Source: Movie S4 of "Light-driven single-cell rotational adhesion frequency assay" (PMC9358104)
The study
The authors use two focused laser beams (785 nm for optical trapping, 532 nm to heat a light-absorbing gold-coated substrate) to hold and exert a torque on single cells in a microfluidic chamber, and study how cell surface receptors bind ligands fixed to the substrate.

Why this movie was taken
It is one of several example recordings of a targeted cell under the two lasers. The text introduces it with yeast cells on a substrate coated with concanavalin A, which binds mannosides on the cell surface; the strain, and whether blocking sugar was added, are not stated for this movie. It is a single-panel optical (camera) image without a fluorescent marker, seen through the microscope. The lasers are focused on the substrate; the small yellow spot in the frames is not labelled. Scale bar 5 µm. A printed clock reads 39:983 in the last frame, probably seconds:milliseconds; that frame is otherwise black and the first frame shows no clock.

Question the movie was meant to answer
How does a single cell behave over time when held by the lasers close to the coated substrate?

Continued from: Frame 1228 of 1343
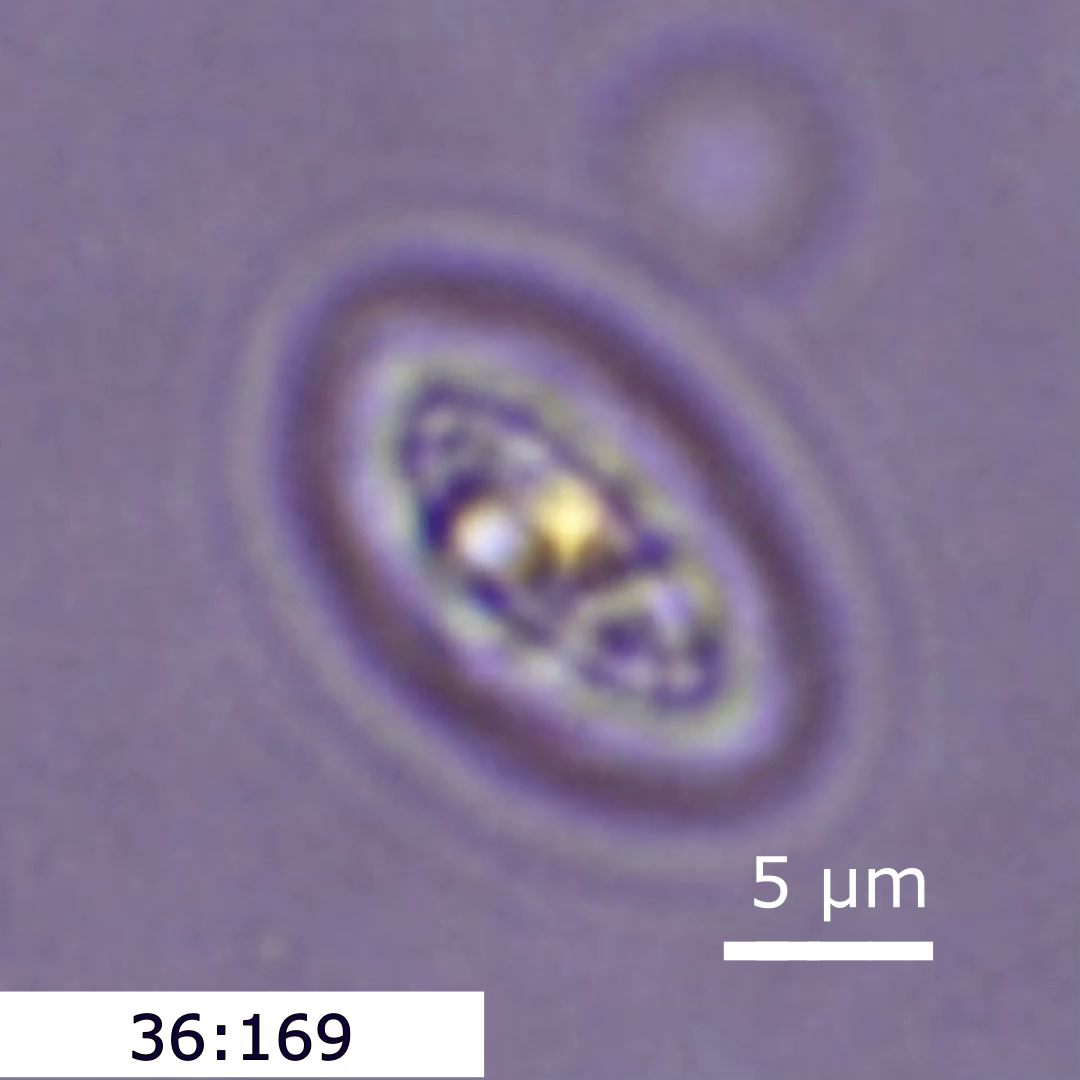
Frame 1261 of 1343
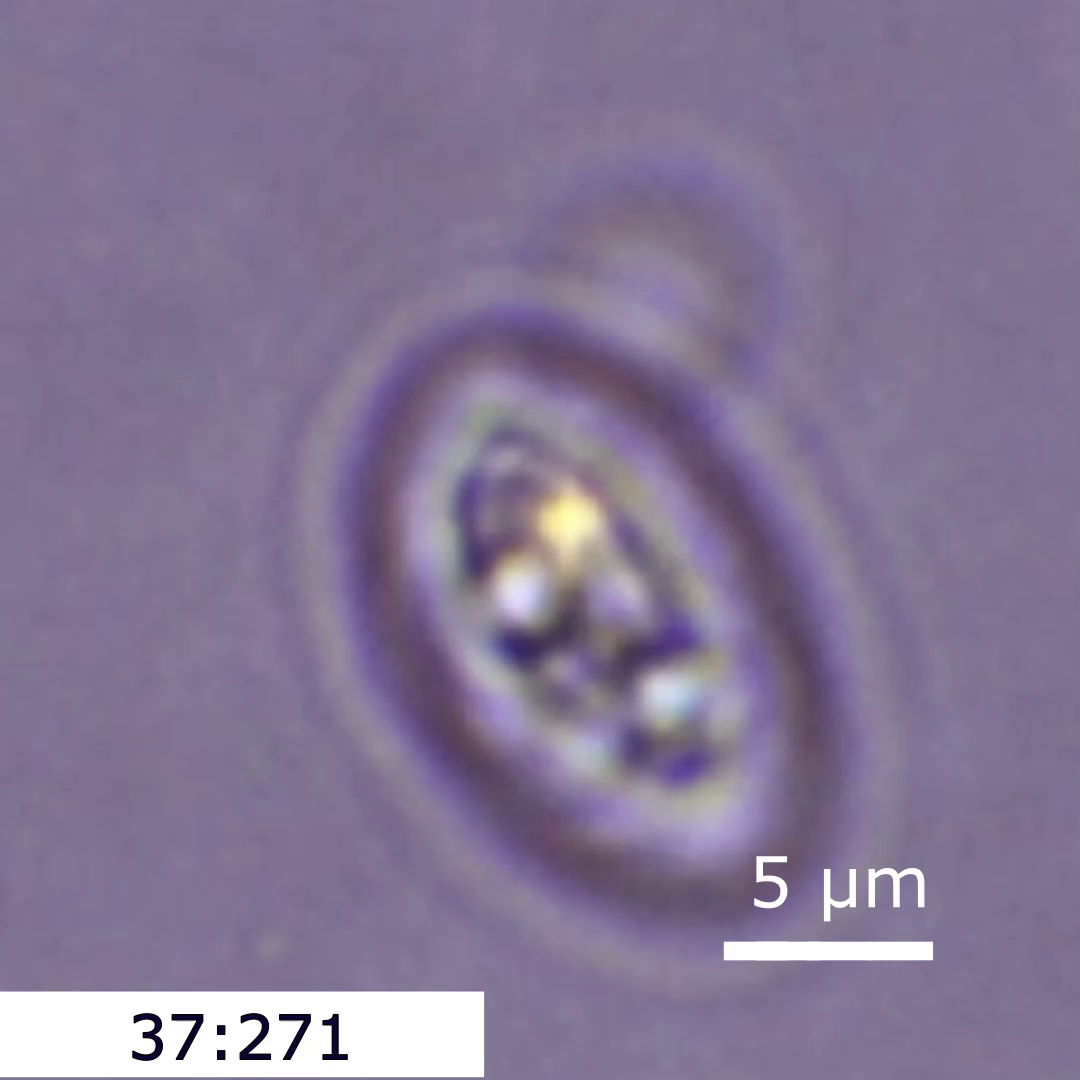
The trap is losing its central hold again, and a fifth clockwise kick follows. The cell's counterclockwise spin adds only a few degrees and stalls by about 36.5–36.7 s, as the cell begins to slip lengthwise. The long axis then swings roughly 20° clockwise in the last half second, leaving the cell more than 2 µm off-centre. The slip leads the swing by a tenth of a second or so, and led more clearly in the second and third kicks, so displacement may help reverse the torque. Rupture of a few mannoside–concanavalin A bonds could still release the slip.

The roll continues through the stall. The paired refractile bodies and the single body swap flanks by about 36.9 s and are back on their way by 37.3 s, within a roll that still takes about 1.0–1.05 s per turn, with no obvious braking by adhesion.

The blurred neighbour, probably another cell, moves about 3 µm nearer the spot, so trapping or heat-driven flow may be drawing it in. Its image now overlaps the cell's diffraction fringe, but their different heights leave contact uncertain. It could have nudged the cell, although earlier kicks occurred without it nearby.

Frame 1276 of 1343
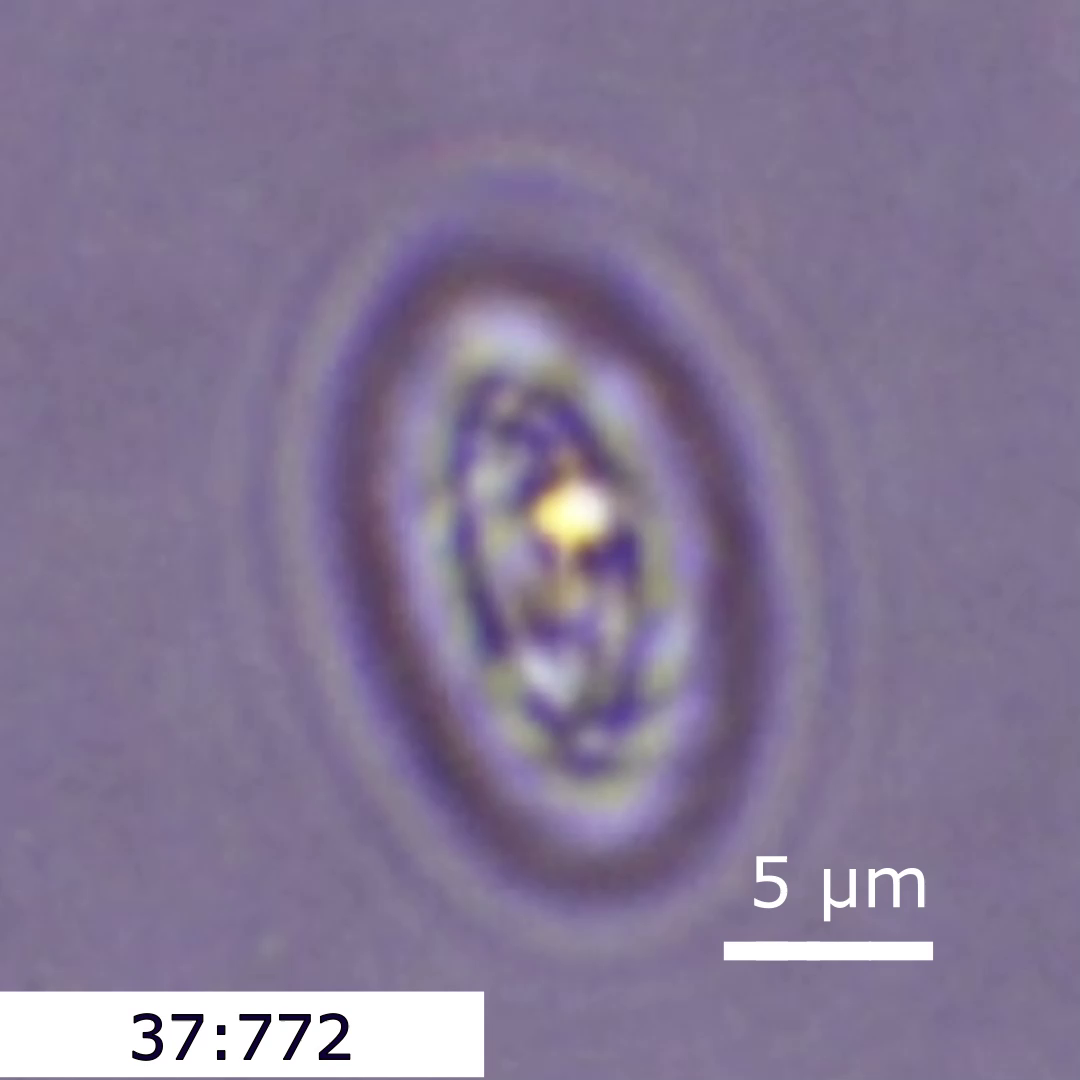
The fifth kick ends as the trap starts pulling the cell back over the spot, with no sign that either end is anchored. The long axis swings about another 15° clockwise, fastest in the first 0.2 s. The cell then slides lengthwise, and its offset falls from about 2.5 µm to around 1 µm by 37.8 s. This again resembles trap recapture after an instability, although a few mannoside–concanavalin A bonds could have broken earlier.

The roll continues. The refractile bodies sit on opposite flanks at about 37.4–37.5 s, then move inward and reach or cross the midline by 37.7–37.8 s, consistent with roughly one turn per second.

The neighbour, probably another cell, shifts sideways by about 3 µm and nearly disappears into the cell's image, largely because the recentring cell slides across it. Two stiff-walled yeasts could overlap this way only at different heights. The neighbour may still touch and nudge the cell, but the continuing roll argues against the two being jammed together.

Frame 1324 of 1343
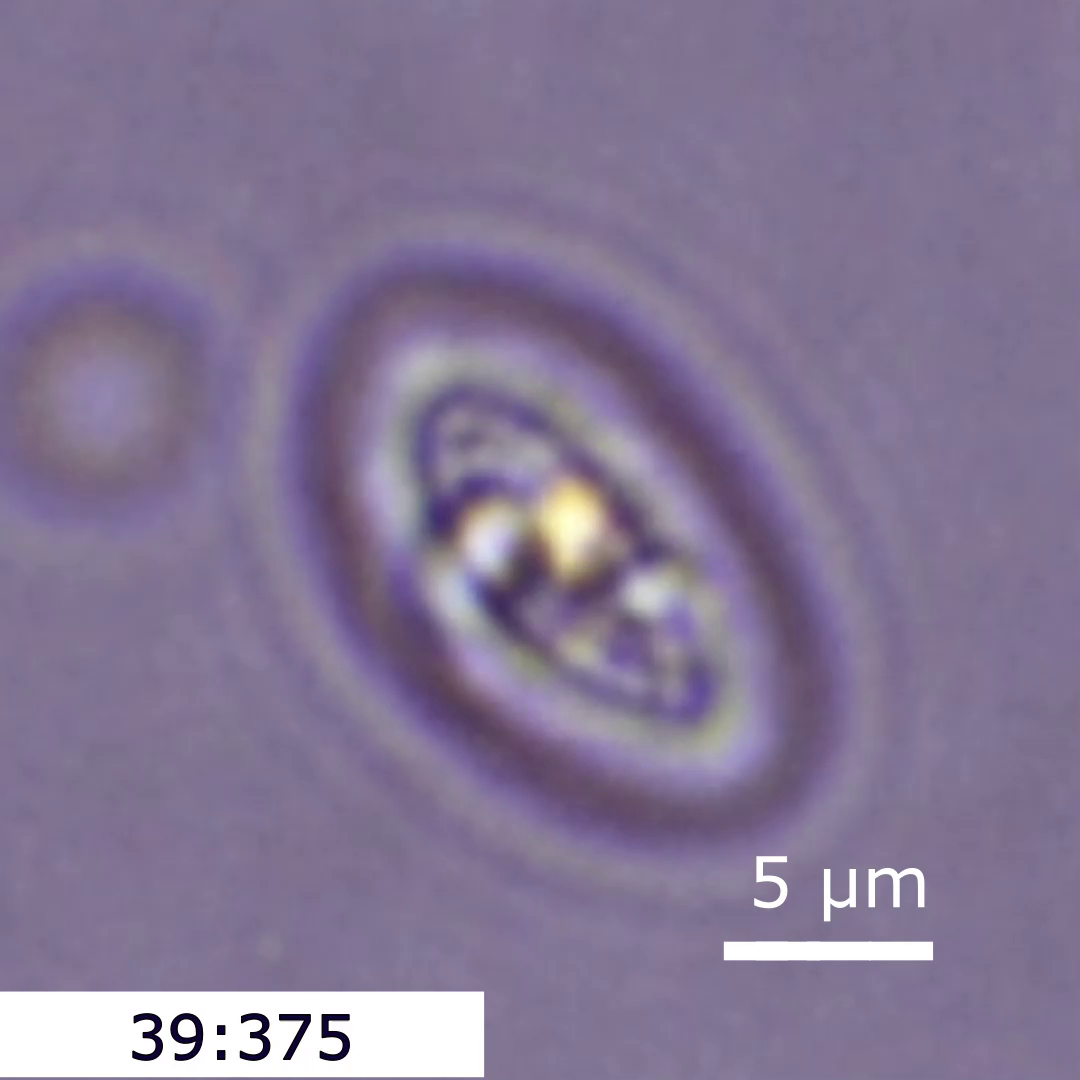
The trap finishes recapturing the cell, which resumes its counterclockwise spin and still shows no firm adhesion. The cell's small lengthwise offset disappears by about 38.0 s and then only wavers, while the spot stays about 0.6 µm to one side of the long axis, as it has throughout the hold. The axis swings about 25° in 1.6 s. That rate, about 15° per second, resembles earlier recoveries, so the fifth kick left no lasting tether.

Rolling stays regular. The paired and single refractile bodies swap flanks, cross inward and return to the same arrangement after 1.0 s, supporting about one turn per second. Any mannoside–concanavalin A bonds are therefore probably too sparse or short-lived to brake the cell noticeably.

The neighbour, probably another cell, starts to show beside one flank by about 38.4 s, having crossed the target's outline at a different height. From 38.9 s it moves away at roughly 6 µm/s, ending nearly 12 µm from the cell's centre. Its escape rules out lasting attachment or capture and weakens the earlier idea of steady trapping. Heat-driven circulation, or flow around the turning cell, may have carried it past. The target neither follows nor changes its roll, so any contact was brief or weak.

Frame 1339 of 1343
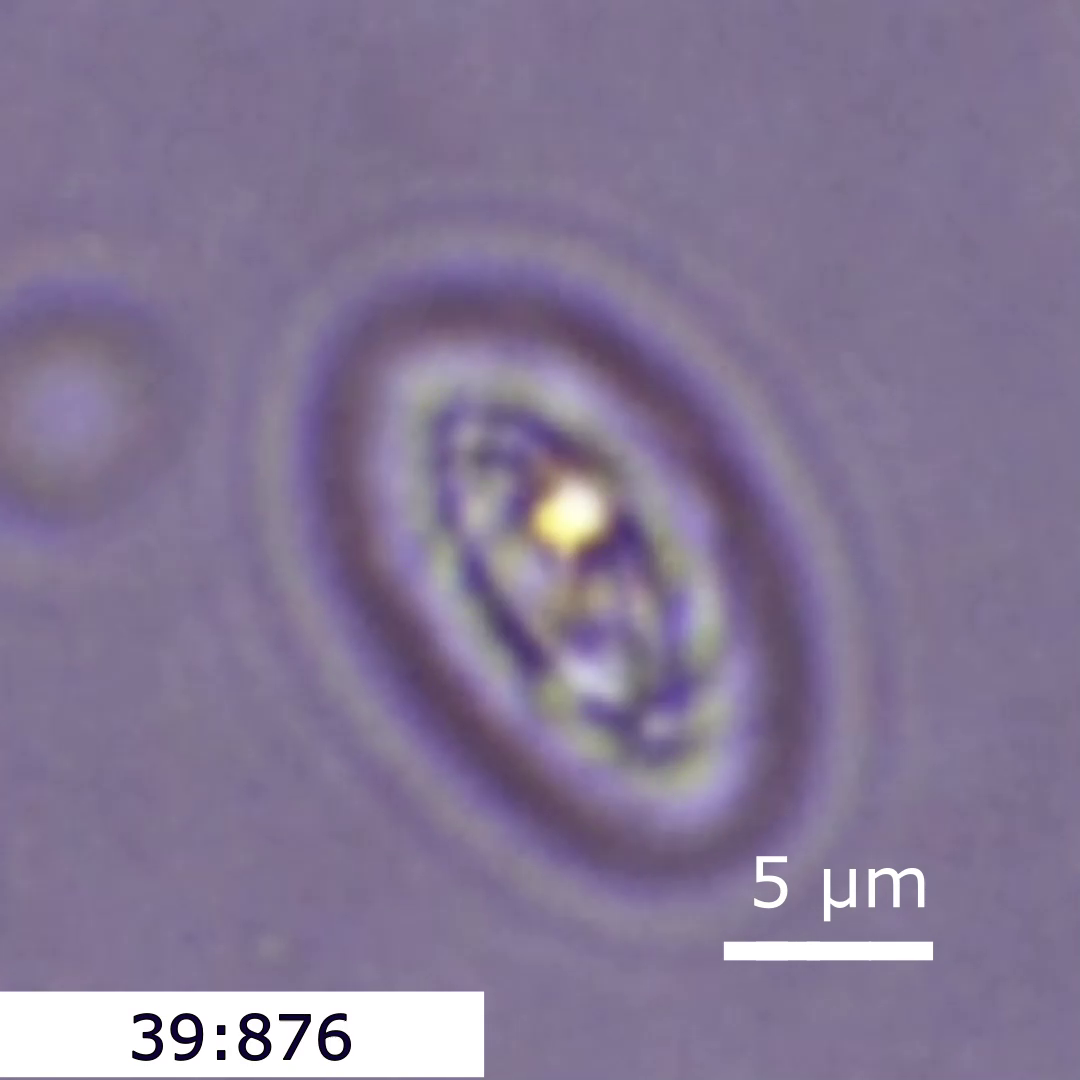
The cell's last counterclockwise recovery stops, and it begins to tip and slip in the way that came before earlier kicks. The long axis holds steady until about 39.6 s, then tilts clockwise by roughly 5° by 39.9 s. The cell meanwhile slips about 0.5 µm lengthwise, beginning before the tilt and leaving the spot roughly 1.1 µm from its centre. This could be the start of a sixth kick. It could equally be one of the lesser slips of this size, as near 14–17 and 34.8 s, from which the cell recovered without a kick. Either fits an unsteady trap balance, although rupture of a few mannoside–concanavalin A bonds could still start the slip.

The cell keeps rolling. The refractile bodies sit at opposite flanks until about 39.7 s, then move inward within 0.1–0.2 s, so there is no sign of braking by adhesion.

The neighbour, probably another cell, moves almost 1 µm farther by 39.6 s and then nearly stops, so the flow carrying it has probably weakened locally. With the neighbour about 12 µm away, contact cannot explain this new slip.

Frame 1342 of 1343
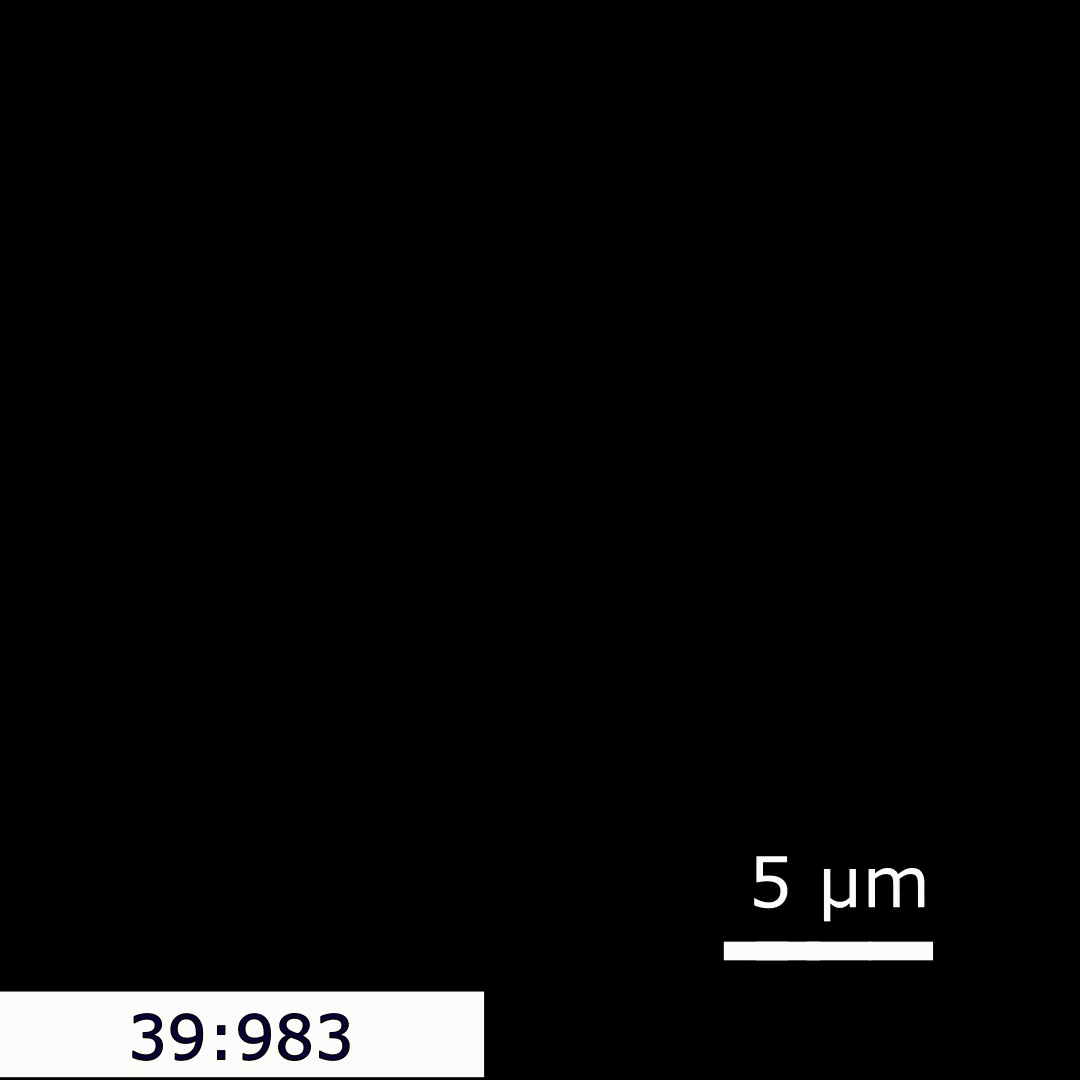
The cell's behaviour can no longer be followed: the picture is black by about 39.98 s, with only the clock and scale bar remaining. The recording has most likely ended, so this is not evidence that the cell detached, died or left the trap. A sixth kick therefore stays unconfirmed, because the cell had tilted by only a few degrees when last seen.

Over the visible record, the cell completed nearly 40 turns about its long axis at 0.9–1.1 s each and was pulled back over the spot after each of five large kicks. Its roll never paused, even when spin in the plane did. Adhering cells in companion recordings of the same study freeze their interior for seconds, so mannoside–concanavalin A bonds never visibly held this one against the laser-driven torque. Why they failed remains open: each wall patch may have passed the lectin too quickly, a fluid gap may have kept the surfaces apart, or blocking sugar may have occupied the lectin. Weak, brief bonds could still have formed unseen.

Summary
Concanavalin A on the gold surface can hold a yeast by its wall mannosides, but each bond is weak. The cell stays only if enough bonds form to resist the torque from optical forces and heat-driven flow. This elongated cell, probably a yeast, starts outside the bright spot and is drawn over it just as the clock starts. It at once begins rolling about its long axis and keeps doing so, in one direction, at 0.9–1.1 s per turn for nearly 40 turns. The spot stays 0.6–0.9 µm to one side of the long axis. In other work, a heating spot offset about 0.5 µm made yeast roll through heat-driven surface flow (PMC13381599), so a similar flow probably drives it here.

From about 1 s the long axis also spins counterclockwise, at about 25° per second until 6.5 s, then settles near one heading. From 11.5 s, five large clockwise kicks of about 30–60°, with lengthwise slips of about 2–3 µm, interrupt this (beginning near 11.5, 21.3, 27.4, 32.5 and 36.7 s), and the cell recentres each time. Smaller slips occur between them. A probable neighbouring cell passes between about 32 and 39 s without lasting attachment. The picture is black by 39.98 s.

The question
The movie shows what the file's title calls continuous rotation: a held cell that is captured, rolls without pause, and is repeatedly displaced and recaptured (frames 76–358 for capture, roll and spin; 799–862 and 1129–1156 for kicks and recovery). It shows no lasting adhesion. Spin in the plane pauses (frames 358–517 and 517–676), but the roll does not. In companion movies of direct and transient adhesion, the cell's interior freezes for seconds, and a stuck cell's long axis can still swing. The roll, not the in-plane angle, is therefore the read-out of adhesion.

It cannot show whether bonds formed briefly, because neither contact nor bonds are visible. The cell's height, any blocking sugar, the laser powers and an uncoated control are also unknown here. One cell cannot give an adhesion frequency, and bond rupture cannot be fully excluded as a trigger of the kicks.

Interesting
First, the roll rate follows heading. A turn takes about 0.9 s at one heading and 1.1 s some 65–75° farther round, and the slower roll returns whenever the cell revisits that heading. I am fairly sure of the pattern. An asymmetric beam, its polarisation, or uneven heating could cause it; rotating the polarisation or beam shape should shift the preferred heading if so.

Second, all five large kicks begin within about 15° of the same heading and slide the cell toward the same end, about 10, 6, 5 and 4 s apart. The shared heading suggests a trap instability. The shortening gaps could reflect accumulating heat or a changing cell height, but five events, with smaller slips between them, are too few to be sure. Longer recordings of many cells, with laser powers varied separately and temperature measured, would test it.

Third, the cell rolls largely in place. A thin fluid gap, or a wall slipping over lectin, would explain why rolling does not carry it away. That it stays is clear; why is a guess. Interference measurements of the gap, compared with and without lectin or soluble mannoside, could distinguish these.

